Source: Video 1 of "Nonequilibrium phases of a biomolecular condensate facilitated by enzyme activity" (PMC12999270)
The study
The authors mix purified LAF-1, a DEAD-box RNA helicase found in C. elegans P granules, with a designed RNA of repeated base-pairing hairpins (4xMS2). They ask how ATP-dependent helicase activity and RNA base-pairing together affect the condensates. There are no cells; everything is in vitro.

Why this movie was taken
It is the basic description of the system with ATP (1.6 mM MgATP, 5 µM LAF-1, 75 ng/µL RNA, 200 mM NaCl, 21-22 °C). The sample was incubated for 8 minutes, then placed in a passivated chamber on a coverslip. Three panels show the same field: left, 4xMS2 RNA labelled with fluorescein-UTP (green); middle, LAF-1, of which at most 1% carries Dylight-633 (magenta); right, the composite, where overlapping green and magenta look whitish. The round objects are the condensates. Described as a two-hour time course; the methods give 5-minute intervals for the time-course datasets. The printed clock is hh:mm, from 00:18 to 01:44 in this file. Scale bar 5 µm.

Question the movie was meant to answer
How are RNA and protein distributed within the condensates, does either change over time, and does condensate size matter?

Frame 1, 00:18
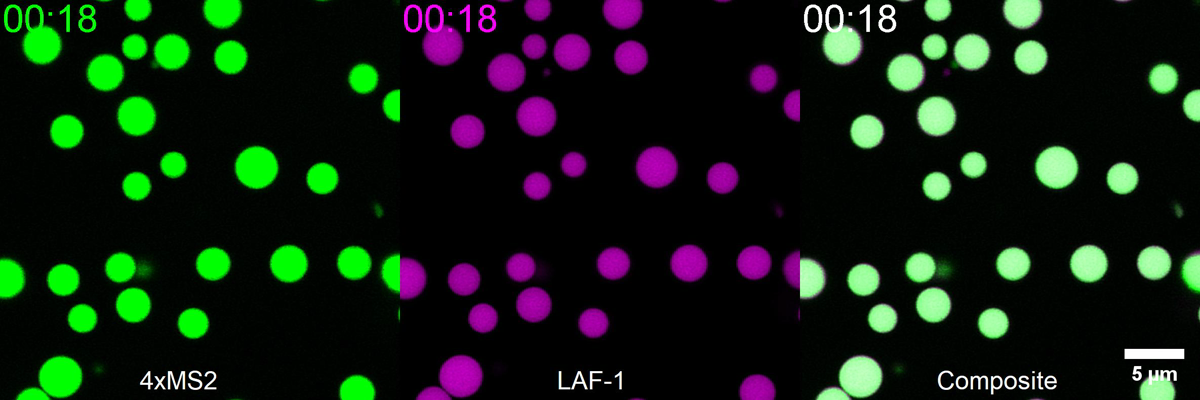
LAF-1 and 4xMS2 RNA have demixed together into a dense phase, leaving a surrounding solution depleted of both. In other work, LAF-1's disordered, arginine-rich RGG domain drives condensation through weak multivalent contacts and RNA binding, while its DEAD-box core clamps RNA with ATP, locally opens short duplexes and lets go after hydrolysis. The RNA's repeated hairpins can fold within one molecule or, once opened, pair with neighbouring molecules. The helicase could therefore loosen an RNA network or, by freeing trapped hairpins, help one form. The movie asks which way the mixture drifts while ATP is available, whether RNA and protein stay mixed, and whether condensate size matters.

At 18 minutes, the condensates are separate, smooth spheres about 2–3.5 µm across, so surface tension has rounded them, as expected for liquid-like droplets, although shape alone does not prove that they still flow. LAF-1 fills each one almost evenly, and RNA occupies the same volume, with no resolved core, shell or holes in either large or small condensates. The RNA signal looks saturated, so modest internal differences could be hidden. This apparently mixed state is the baseline; it need not be equilibrium, since base-pairing may rearrange slowly.

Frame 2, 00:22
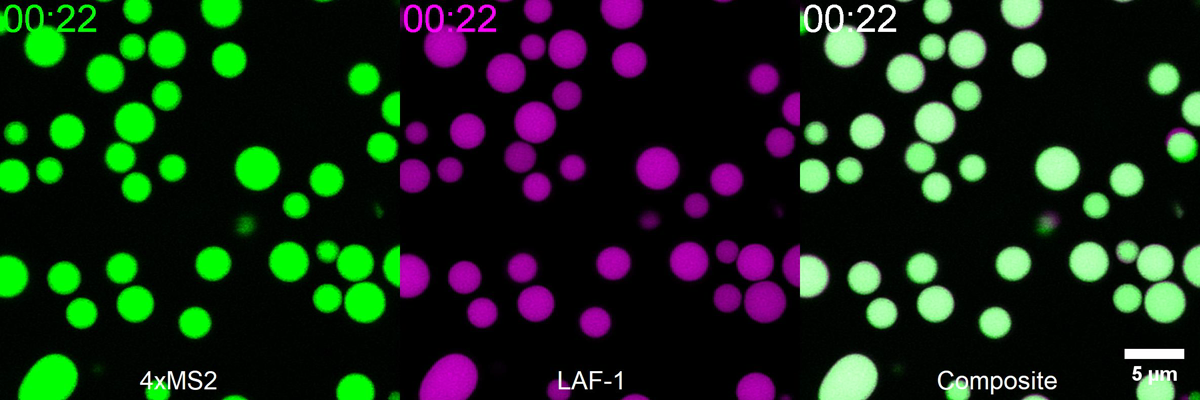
The condensates are still fluid enough to fuse, which supports the earlier liquid-like reading. Two neighbours near the lower-left edge at 18 minutes have become one smooth, elongated body. Surface tension has apparently erased the neck between them but not yet rounded the product. Its relaxation time is unknown, because the moment of contact fell between frames.

Roughly a dozen more condensates now lie among the earlier ones, most of which have barely moved. They arrived within four minutes, already micrometres across, so they probably sank from the solution above, since the dense phase is heavier, rather than nucleating here. One near the right edge has offset RNA and LAF-1 images, as expected if it drifted between channel exposures, so this is not demixing. Several newcomers have weaker LAF-1 signal, perhaps because they sit at a different height, though a compositional difference is possible. RNA and LAF-1 still share each condensate's interior, with no resolved separation at any size.

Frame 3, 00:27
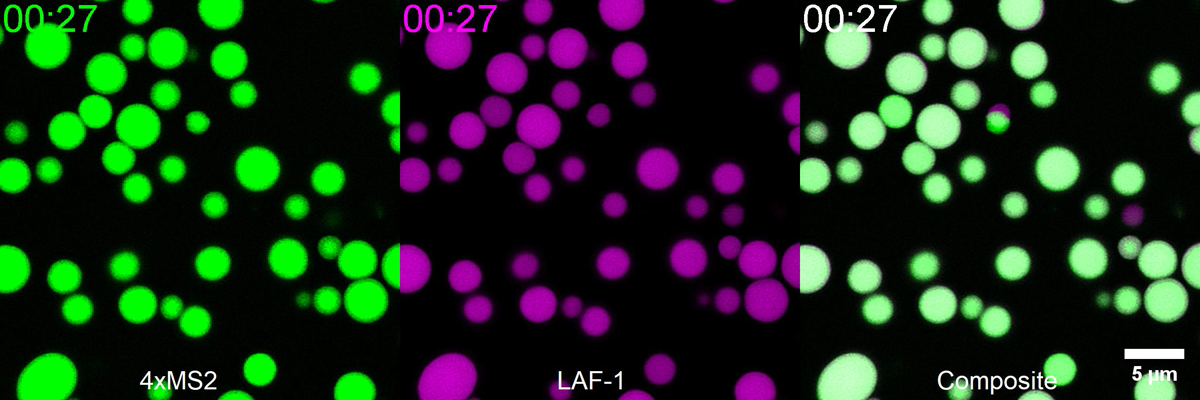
The smallest condensates are starting to lose RNA signal. One stationary droplet at the left, about 2 µm across, drops by roughly a fifth through its whole interior while its LAF-1 drops only about 7%, so focal height alone does not explain it. Other small ones dim toward their margins, where curved edges and focus could produce the same look. The largest stay saturated, which could hide similar changes. RNA leaving, rearrangement and bleaching are all still possible, and no distinct core or shell has formed.

The merged body at the lower left is rounding, its visible part falling from about 1.4 to 1.25 times as long as wide in five minutes. In other work, droplets of tandem LAF-1 RGG domains without RNA fuse and round rapidly (PMC6065366), so base-paired RNA may be slowing flow here, although sticking to the coverslip could also hold the shape.

More micrometre-sized condensates have arrived, probably by settling. One small droplet shows displaced RNA and LAF-1 images, and another appears almost only in LAF-1; movement between exposures explains both better than separation of the components. One large condensate in the upper left has widened by about 7% and shifted slightly, so it probably absorbed an arrival rather than growing from solution.

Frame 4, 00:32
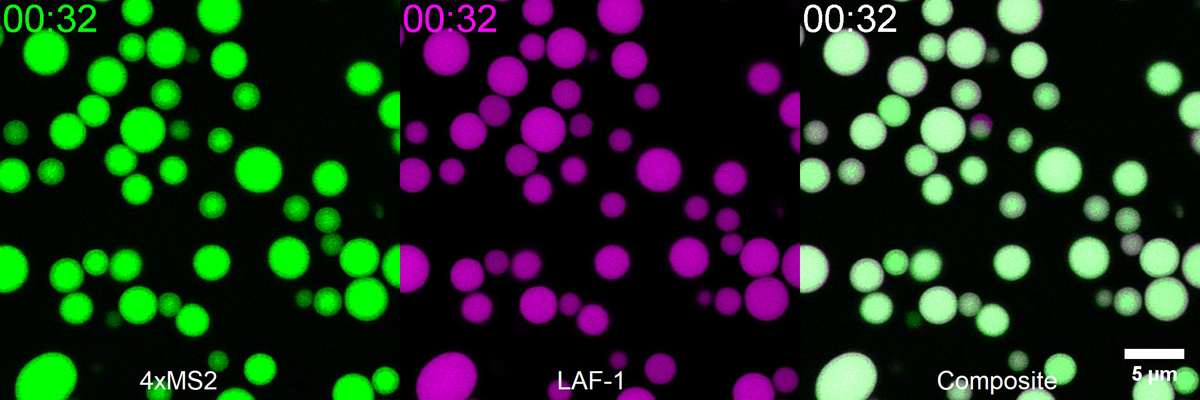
The condensates are losing RNA signal while LAF-1 stays even, and the smaller ones show it most clearly. Several of the smallest are already dim right through, having lost at least a sixth of their RNA signal in five minutes while their LAF-1 holds or rises. In somewhat larger ones that hardly moved, the RNA-dim margin has widened inward, leaving a brighter centre with no sharp boundary, and the largest show only a thin dim rim. Because LAF-1 still reaches the edge of the same condensates, curvature or focus alone now looks less likely. Bleaching could contribute, and saturation may hide similar changes in large condensates.

A fall through the whole of a small condensate fits RNA leaving better than RNA merely gathering inward, though pairing between freed hairpins could still hold RNA at larger centres. LAF-1 may be opening pairings so that RNA can escape; nothing here tests that. A loss starting at the surface would reach the centre of small condensates sooner.

Several neighbours still touch without merging, and the fused body remains elongated, consistent with slow flow, although height differences or surface adhesion could also explain this. More condensates have arrived, probably by settling.

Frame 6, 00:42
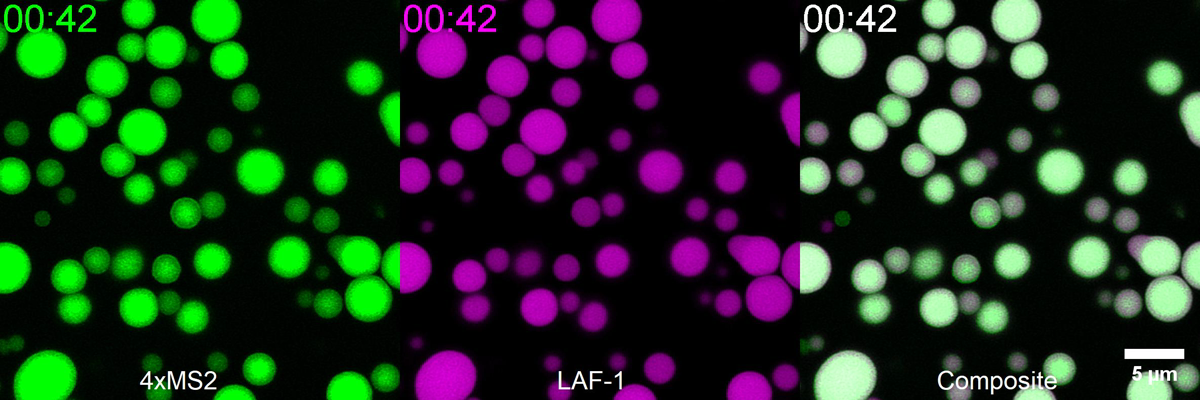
The condensates keep LAF-1 while their RNA signal falls, and the smaller ones are furthest along. Several stationary small condensates are now dim right through, whereas medium ones keep a bright RNA centre inside a wider dim margin. Because those small centres fade rather than brighten, inward gathering of RNA alone no longer fits well. RNA loss through the surface or fluorescein bleaching fits better, and saturation could hide similar losses in large condensates. Two newcomers that were bright at 37 minutes have also dimmed by 42, so time in view or near the coverslip may matter as well as age. The larger of them has a thin RNA-bright outer edge, possibly RNA binding from solution.

At the right, a small condensate is fusing with a large neighbour. LAF-1 runs continuously across the teardrop-shaped pair, but the smaller lobe remains RNA-poor. The dense phase can therefore still coalesce, while RNA apparently mixes slowly, probably held by base-pairing.

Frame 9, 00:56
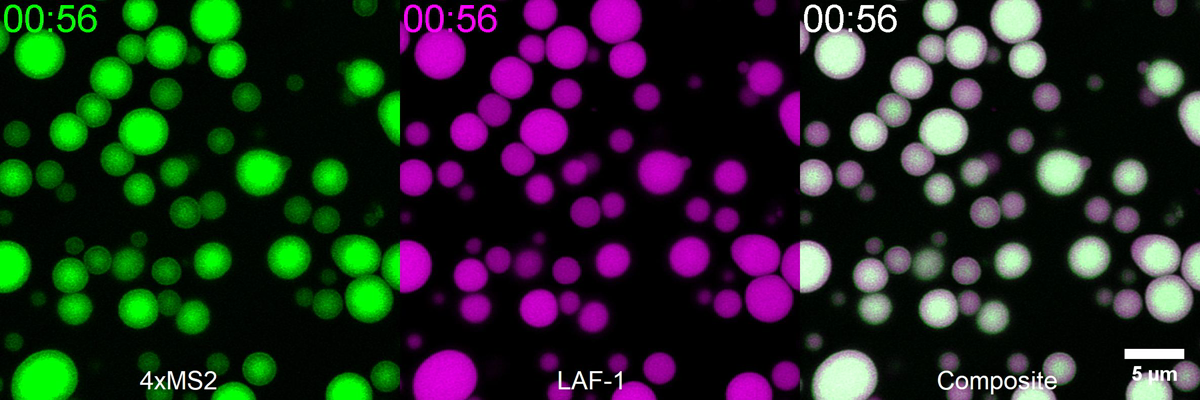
The condensates are still losing RNA signal from the outside in while LAF-1 stays even and brightens by about 7-9%. Small ones, already dim, lose roughly another quarter of their RNA signal, medium ones fade by a similar fraction to a weak central maximum, and the largest keep a saturated centre inside a widening dim margin. This order fits RNA leaving through the surface, with more distance to cover in larger condensates. The RNA signal in the clear solution, far from any condensate, has meanwhile risen faintly, which fits release and is not what bleaching would do. Small condensates that arrived by 51–56 minutes are already RNA-poor, so long residence in this spot, suggested earlier, is probably not required; some bleaching is not excluded.

A thin RNA-brighter edge now outlines several faded condensates, perhaps RNA held or rebinding at the interface.

The teardrop pair rounds to an egg shape within about five minutes and then almost stops, still about 1.2 times as long as wide at 56 minutes, with its former small lobe RNA-poor. LAF-1-rich material can therefore flow, but something halts the relaxation, perhaps the RNA-rich part acting as a base-paired network or adhesion to the coverslip. Another small condensate has attached to a large one near the centre.

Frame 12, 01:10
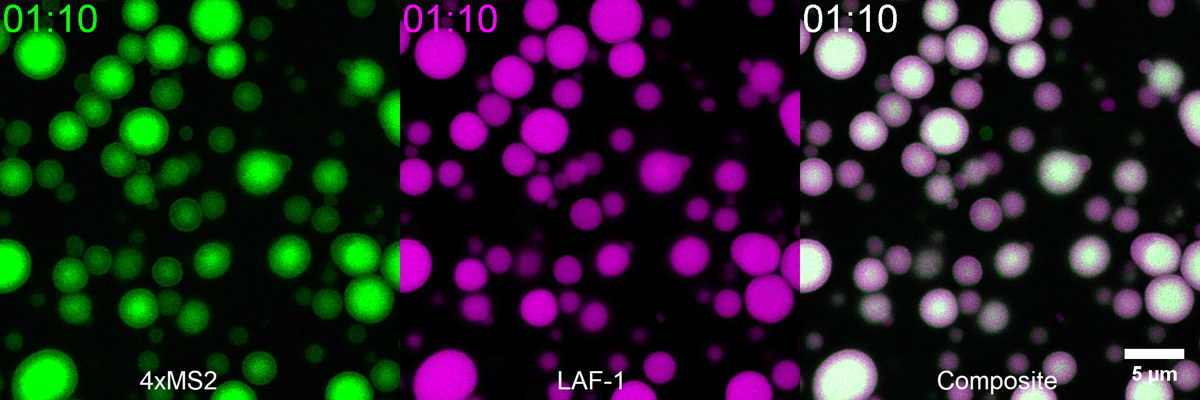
The condensates go on losing RNA from the outside in while LAF-1 stays even and most diameters barely change, so a LAF-1-rich phase persists without its original RNA load. Small and medium ones each lose about another fifth of their RNA signal, and the largest keep a saturated but shrinking centre. Small new arrivals are RNA-poor from the start, again favouring loss in solution over bleaching. Helicase-assisted escape of RNA is plausible, but RNA breakdown into short, mobile fragments would look similar.

Fusion offers a clue to the material state. At the left, a small RNA-poor condensate is touched by a still smaller one, the two look like a teardrop by 01:06, and by 01:10 only a slightly elongated body remains. The egg-shaped RNA-rich body at the right and the large one at the lower left hardly relax. Less RNA pairing may make small condensates more fluid, although smaller droplets also round faster and this partner adds little volume. The central pair keeps its bump, so its joining is slow, or the two simply overlap at different heights.

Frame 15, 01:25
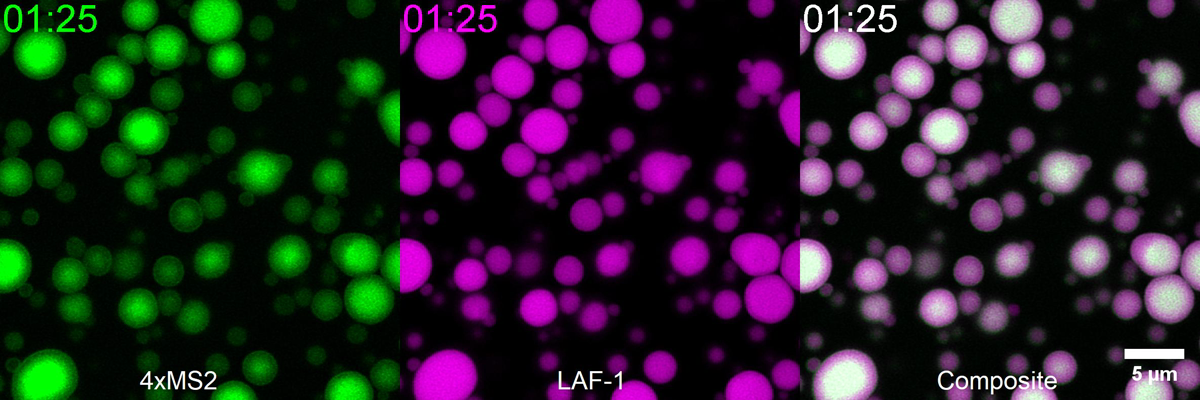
The condensates keep losing RNA from the margin inward while LAF-1 stays even and their sizes hold, and the front has now reached deep into the large ones. Several, including the one below the egg-shaped body, have largely lost their saturated centre, whereas the very largest still keep one. Small ones are slowing but not finished: they lose about 12% of their RNA signal here, against about a fifth over the previous 14 minutes, as if the remaining RNA were approaching a balance between LAF-1 binding and escape. Graded profiles without a sharp boundary fit slow outward movement through the dense phase, probably with LAF-1 opening pairings; RNA breakdown remains possible. Thin RNA-brighter rims persist on faded condensates.

Touching neighbours keep different RNA levels, so RNA does not visibly even out across these contacts. The egg-shaped body and the central pair hardly relax. A touching pair of small RNA-poor condensates near the centre also stays separate for 15 minutes, which weakens my suggestion that low RNA makes condensates fuse readily, although they may lie at different heights or be held by the surface.

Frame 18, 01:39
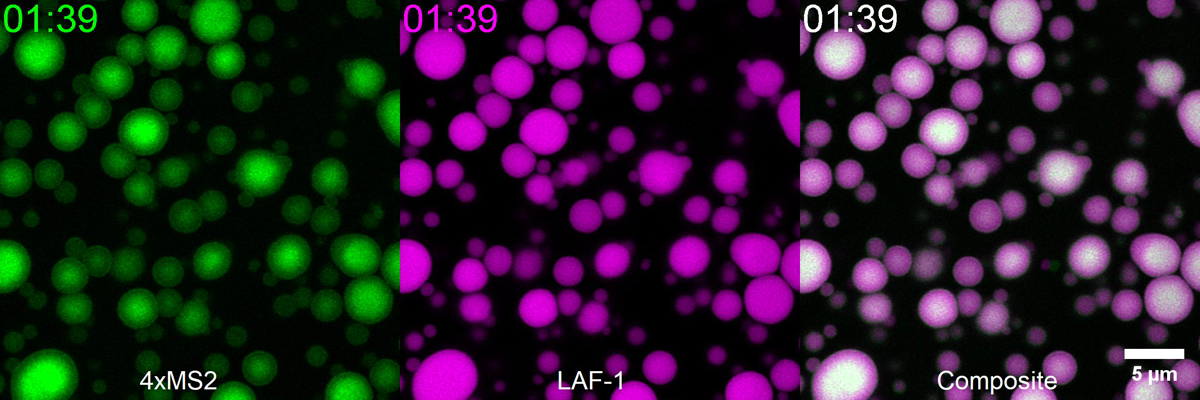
The condensates are still giving up RNA while keeping LAF-1, and most of the remaining change is in the large ones, which lose about 15% of their RNA signal here against 4-8% in smaller ones. The large condensate at the upper left loses its saturated centre almost completely by 01:34, and that centre keeps falling to 01:39. The one right of the medium chain and the largest at the lower left keep shrinking bright cores. With less saturation, their RNA shows a smooth dome, highest in the middle. Falling centres at steady diameter favour net loss over inward gathering, and a graded profile fits slow outward transport, probably as LAF-1 opens pairings. RNA breakdown or some bleaching could still contribute.

Small condensates change least, and their RNA-brighter rims are fainter but still visible on some.

The central pair makes no progress toward fusing: its RNA-poor lobe projects as far at 01:39 as at 01:25. Between 01:25 and 01:30 it looks smoother and the blurred small cluster beside it looks more compact, but a small focus shift explains both, because the same look appeared and went at 01:20. The touching small RNA-poor pair also stays separate. Contact without coalescence fits a stiff, networked interface or different heights.

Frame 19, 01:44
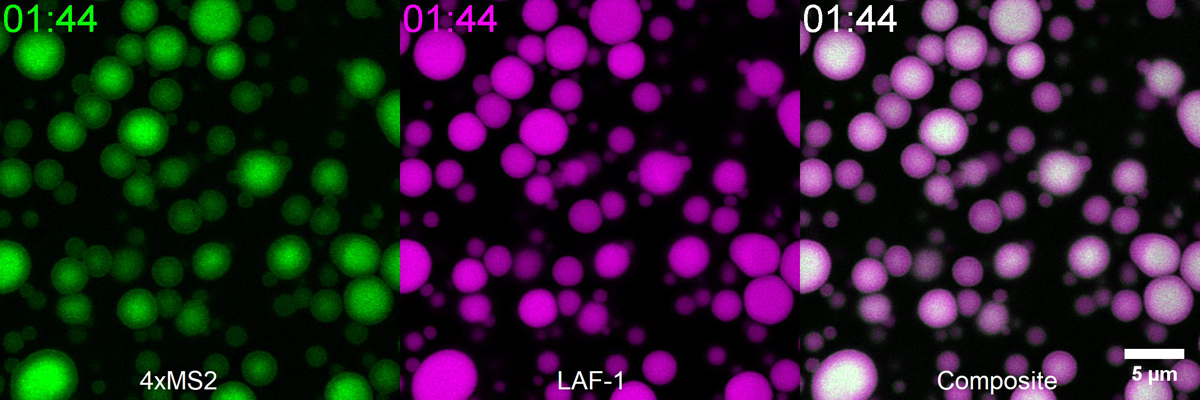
The condensates lose only a little more RNA in these five minutes, about 4% at every size, while LAF-1 falls by about 1%, so the mixture is changing slowly and is not yet uniform. The large condensate right of the medium chain and the largest at the lower left still lose saturated RNA signal from their centres at steady diameter. A similar fractional drop at all sizes may include some bleaching, unlike the earlier size-ordered loss. LAF-1 remains even at every size.

By the end, small condensates are RNA-poor; those below about 1.7 µm are flat, those just above 2 µm keep a shallow central maximum, and larger ones keep an RNA-rich centre. Size therefore matters, as expected if RNA must work its way out through a viscous, base-paired dense phase. LAF-1 using ATP to open pairings is a plausible driver, but this movie has no ATP-free control, and RNA breakdown remains possible.

The central large condensate still carries a distinct RNA-poor lobe, unchanged in reach, so this is stalled fusion or overlap in height.

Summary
LAF-1 and 4xMS2 RNA condense together through multivalent protein-RNA contacts, while RNA hairpins can pair between molecules and LAF-1 can use ATP to open short duplexes. At 00:18 the condensates are round and appear mixed, although the RNA signal is saturated. More condensates then arrive, probably by settling, and a few fuse. From about 00:27 RNA dims at margins; by 00:32 the smallest are dim throughout, and by 00:56 medium ones keep only a weak central maximum. The largest fade later, with bright centres shrinking through 01:25-01:39 and graded RNA-rich centres remaining at 01:44. LAF-1 stays even and brightens by about a quarter, and diameters mostly hold after 00:42. The simplest reading is RNA leaving through the surface of a persistent LAF-1-rich phase, slowly because base-pairing impedes its movement; a faint rise of RNA signal in the clear solution by about 01:00 supports release. LAF-1 may promote escape by opening pairings. In other work, ATP hydrolysis by DEAD-box proteins triggers RNA release from granules, and structured RNA arrests Dhh1 condensates (PMC9156751), but without ATP-free or inactive-helicase controls the cause here is a guess. RNA breakdown, some inward rearrangement or bleaching could contribute.

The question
The movie answers the distribution question clearly and its cause only partly. RNA goes from apparently uniform (00:18) to centre-rich with a dim margin (00:56, 01:25, 01:44), without a sharp boundary at this resolution. The paper's companion 3D movie of a two-hour condensate resolves a coarse, aggregate-like RNA core with slight LAF-1 depletion, described there as an RNA network. In this movie LAF-1 looks even throughout. Size matters: small condensates are RNA-poor by 00:42-00:56 and keep falling ever more slowly, whereas large ones still change strongly at 01:25-01:39 and keep RNA-rich centres at 01:44. Only the smallest, under about 1.7 µm, end flat. Early saturation hides when large centres began to fade, so rates cannot be compared exactly. The movie does not show whether helicase activity drives the change, whether the released RNA is intact, or whether large condensates would eventually become uniform.

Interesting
1. A thin RNA-brighter rim outlines several faded condensates (clearest at 00:56), and in small ones the RNA edge comes to lie about 0.1-0.2 µm outside the LAF-1 edge. The companion movie shows the same rim at two hours. RNA may be held at, or rebind to, the interface. Fairly confident that it is real, unsure of cause. Test with unsaturated imaging, swapped dyes and freshly added RNA in a second colour.

2. Condensates start to fuse and then stall: the teardrop at the right goes from 1.4 to 1.25 times as long as wide between 00:42 and 00:46 and then stays near 1.2 to the end, the lower-left body also stops short of round, and the central lobe attached by 00:56 never merges. An RNA network may arrest flow, or adhesion may hold shapes. Confident in the stalling, unsure of the cause. Test with FRAP of both components, controlled fusion, and RNA lacking complementary stems.

3. LAF-1 signal rises by about a quarter, mostly by 01:20, and by a similar fraction in small and large condensates although they lose RNA at different times. That argues against each condensate simply densifying as its own RNA leaves; slow exchange of labelled protein, dye environment or display scaling are alternatives. Confident in the rise, low confidence on cause. Test with calibrated raw intensities, and measure RNA length and concentration in the dilute phase to separate escape from breakdown.

